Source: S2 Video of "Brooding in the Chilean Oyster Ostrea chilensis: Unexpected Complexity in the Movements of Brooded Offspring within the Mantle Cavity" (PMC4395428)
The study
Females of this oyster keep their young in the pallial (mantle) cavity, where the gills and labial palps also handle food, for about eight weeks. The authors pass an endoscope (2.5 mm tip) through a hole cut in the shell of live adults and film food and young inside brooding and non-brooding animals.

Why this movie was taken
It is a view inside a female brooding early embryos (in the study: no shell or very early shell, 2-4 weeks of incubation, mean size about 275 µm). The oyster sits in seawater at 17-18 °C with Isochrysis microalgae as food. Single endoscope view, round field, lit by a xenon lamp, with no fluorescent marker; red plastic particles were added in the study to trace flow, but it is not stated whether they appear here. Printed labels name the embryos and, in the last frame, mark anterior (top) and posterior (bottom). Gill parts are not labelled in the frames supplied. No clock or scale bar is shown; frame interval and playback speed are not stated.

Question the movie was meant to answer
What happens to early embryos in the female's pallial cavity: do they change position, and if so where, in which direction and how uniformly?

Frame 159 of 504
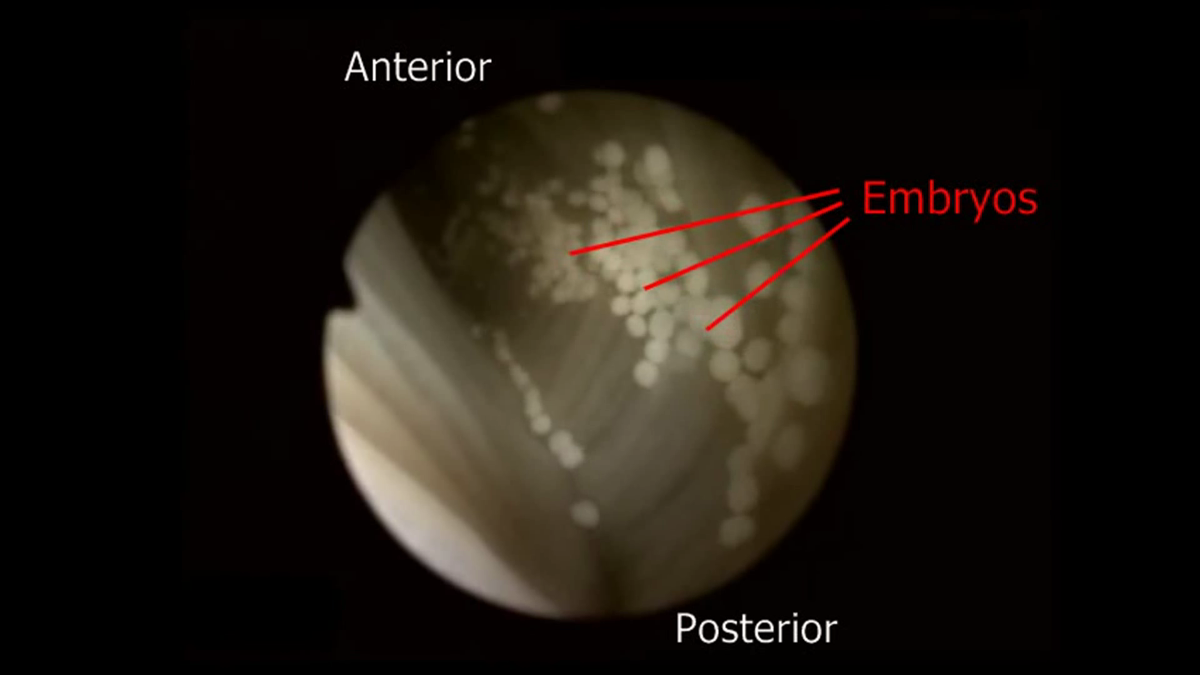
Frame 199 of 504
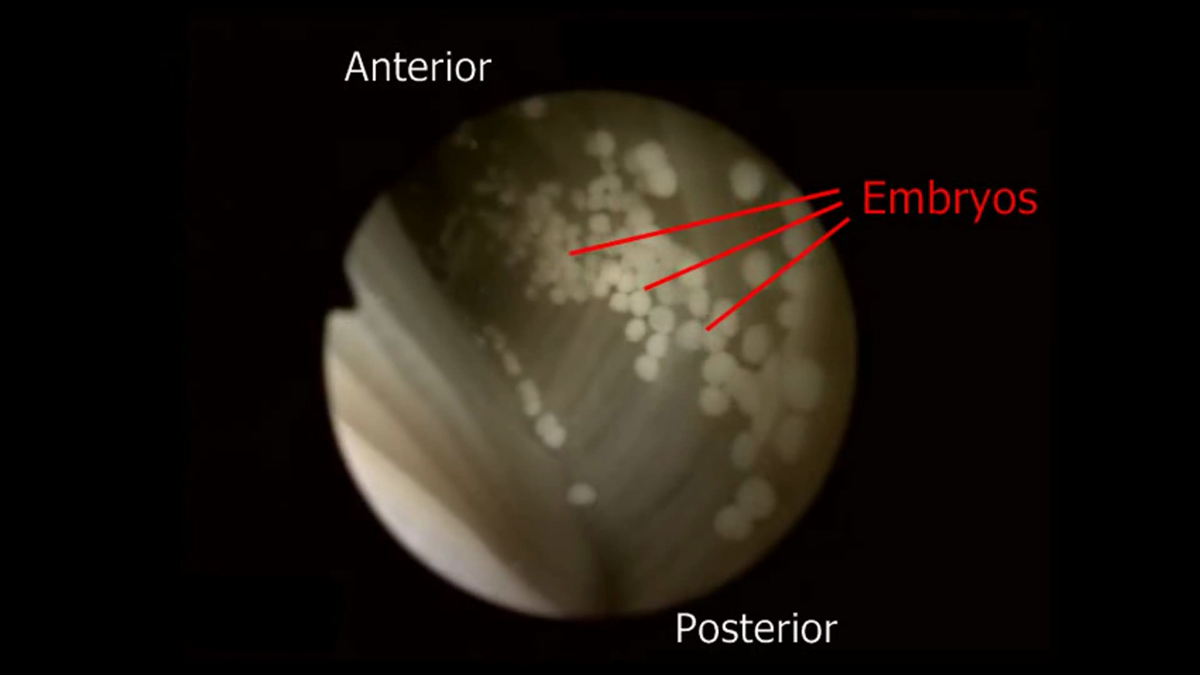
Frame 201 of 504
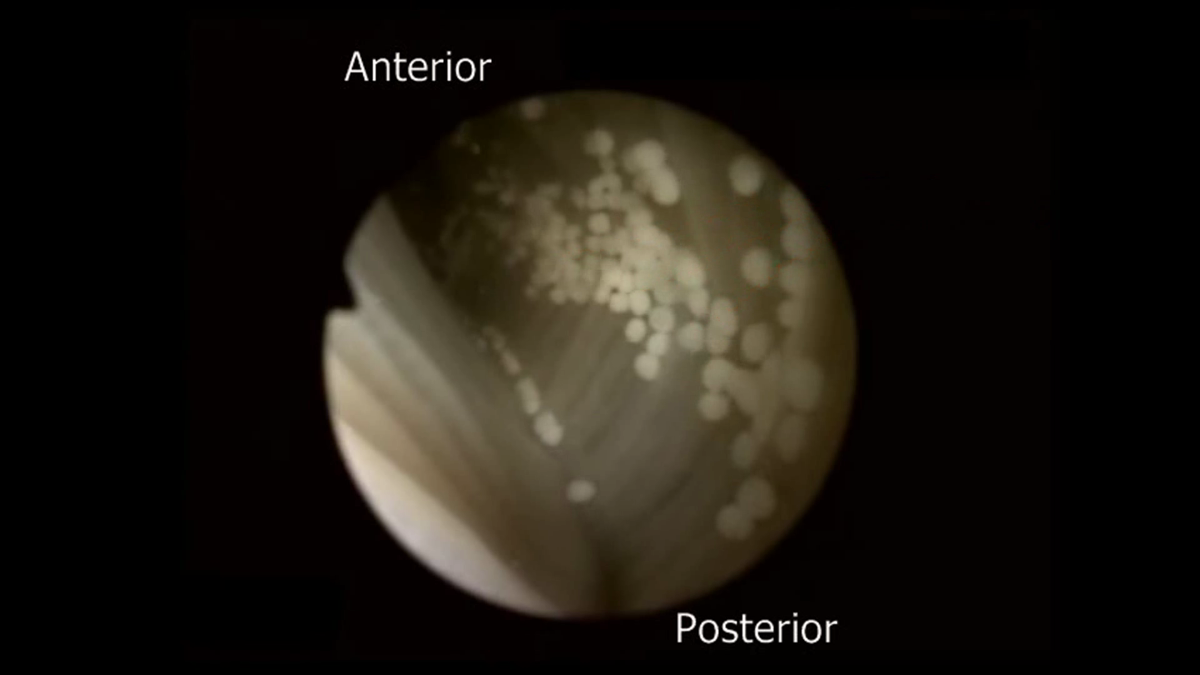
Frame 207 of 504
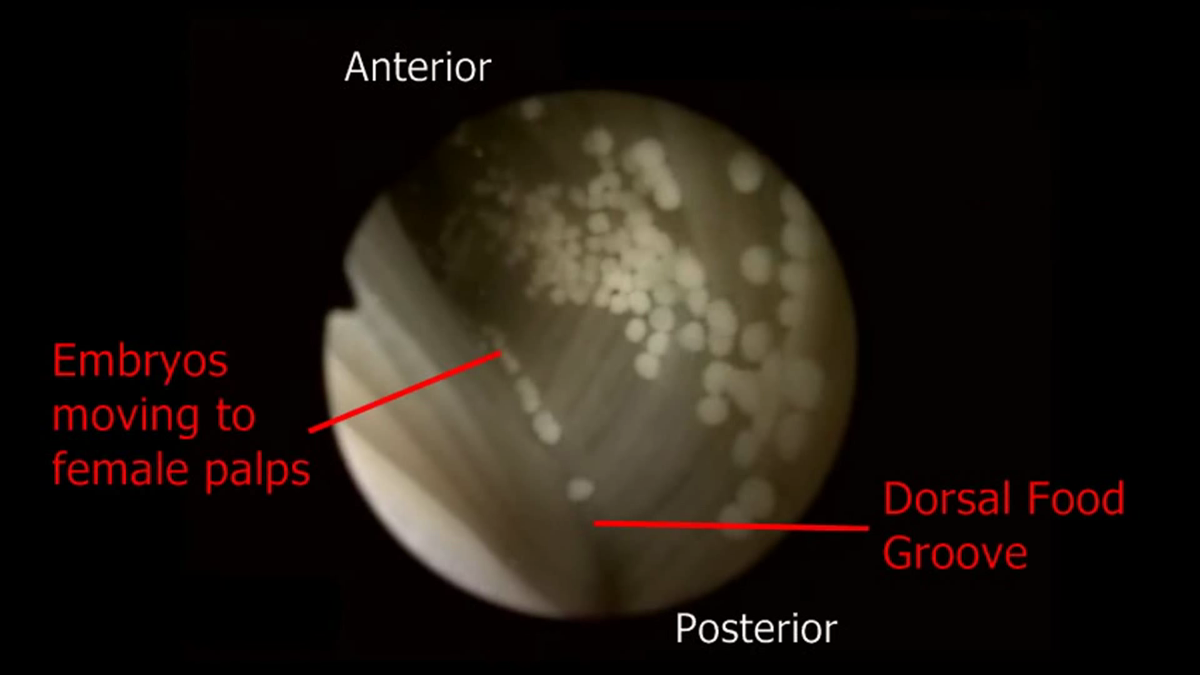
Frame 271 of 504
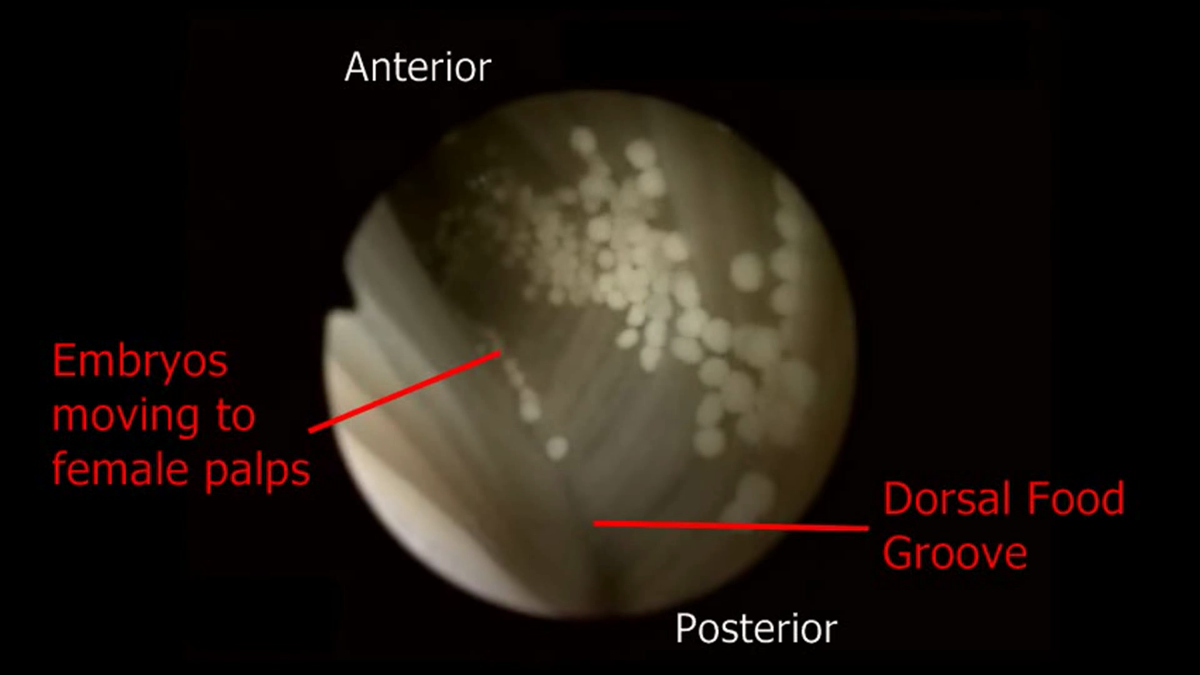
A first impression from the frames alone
One lane carries embryos anteriorward first and posteriorward later. Seen: between about frames 130 and 259 an embryo travels anteriorward along this lane and leaves the view. From about 345 the lone embryo moves posteriorward in nearly the same lane, and from about 402 the nearby embryo follows it toward the clump. The notes stress neighbouring lanes with opposite directions at one time. This is a reversal over time at nearly one projected place. Inference: the current there may switch, or the embryos may occupy layers at different depths that overlap in projection.

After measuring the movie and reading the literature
Oyster embryos climb mother's gill, then fall back
In a brooding Chilean oyster one embryo climbs a stretch of the mother's gill and two others later move back down nearly the same track, which fits the climb-and-fall cycle the authors already described and drew, although whether the two directions run at different depths is not proved.

The young of this oyster lie loose on the mother's gills. The first reader saw one lane carry an embryo one way and later others the opposite way, and asked whether the current switches or two layers overlap.

The key test cannot be run: no stereo or focus series gives depth. What the movie shows is three embryos in one female. A rises at 0.82 px/frame and leaves near frame 262-270. B edges up, hovers about 100 frames and sinks from about frame 325. C enters near frame 345, drops fastest at frames 400-432 (2.0 px/frame) and docks on the clump. Fixed gill structures shift little more than a pixel. The paths are not identical: C runs 23-30 px, just under one embryo diameter, to the left of A.

The flow did not reverse as a whole. The margin row beside the lane moved up in 40 of 41 windows, also while C fell. C is brighter and larger than A at the same height, and fades and shrinks to B's values as it docks. I infer that C was off the gill surface and settled onto it, from one pair of embryos.

S4 continues the same scene. Tracking gave 25 upward and 16 downward tracks; downward ones were about twice as fast. At matched positions 11 of 14 downward tracks were brighter than upward ones (p = 0.057), but overall the difference was not significant (p = 0.22), and only 5 of 16 passed within a diameter of an embryo going up at that moment. Up and down traffic lay mostly side by side, and only 1 downward track was followed by a linked upward one. So climbing and falling repeat in this female, but stacked layers and re-attachment are weakly supported.

The source paper reports the behaviour. Embryos climb the lamella toward the ventral groove, lose contact, fall toward the dorsal groove and are driven back onto the lamella. Fig 9 draws it in nearly this view; Fig 10 gives fall and climb speeds of 426 and 197 um/s. C's 1.4-2.5 times A's speed fits that ratio better than the countercurrent of Fig 11, though one embryo is thin evidence. The lane follows the gill folds, so dorsal and ventral describe it better than anterior and posterior.

B's turn, and the mostly downward traffic in the mid-lane afterwards, leave a local change of drive possible, but the clump under B was sinking too. The observation stands, its cause is inferred, and the behaviour is already in the source paper.

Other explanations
1. Local change over time of ciliary or water drive in this lane: about 15%. For: A rose here at f95-260; afterwards B and C go down, and S4's mid-lane traffic is almost all downward while upward tracks sit in the margin row. B hovers and sinks with constant area and brightness. Free embryos at the top of the clump also go down from about f400. Against: the margin row does not change; A, B and C differ in lateral position; the clump beneath B was moving down too. Missing test: small tracers in this lane.
2. Sporadic maternal countercurrent from the palps: about 15% as a contributor to C's fastest phase (may act with the main explanation). For: C's 2.0 px/frame burst at f400-432. Against: C is 1.4-2.5 times as fast as A, against 426/197 = 2.2 (fall/climb) and 1219/197 = 6.2 (countercurrent/climb) in the paper; with one embryo and large SDs this is weak.
3. Side-by-side lanes at one depth: about 20% for the A/C difference (overlaps with the main explanation, which does not need stacked layers). For: C is nearly one diameter left of A and S4 tracks separate sideways. Against: C's fading and shrinking on docking.
4. Camera or whole-field reversal: about 2%; fixed structures stable, margin row unchanged.
5. Swimming: about 1%; the paper calls these stages non-swimming.

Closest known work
PMC4395428 (opened): the source paper itself. Same: both directions along a lamella, loss of contact, fall, return, speed contrast. Left as new: only the tracking of 3 embryos in one strip, the hover-and-sink of B (1 embryo), and the counted side-by-side pattern in S4; no new principle.
PMC5825078 (not opened, search listing only): endoscopy of particle transport in Mulinia edulis and Mytilus chilensis on algal diets; no brooded embryos in the abstract opening.
No closer paper in five searches, which cover open PubMed Central only.

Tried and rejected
- Camera drift: about 1.2 px or less. Aperture-edge registration not used because labels disturb it.
- Frame repeats: stepped updates only.
- Global reversal: rejected by margin row and groove string; the flow method recovers A's rise, about -0.7 against -0.82 px/frame.
- B before about f150 discarded.
- S4 automated tracking as a test of layers: mixed, does not prove layers; overlay shows mainly separate lanes.
- My first report said the S4 kymograph showed crossing tracks that favour stacked layers. A kymograph takes the maximum across a strip 25-30 px wide, about one embryo, so side-by-side lanes could also appear to cross; that claim is withdrawn as proof.
- S11 kymograph too sparse to count. Failed scripts: checks (part), 30, 42.

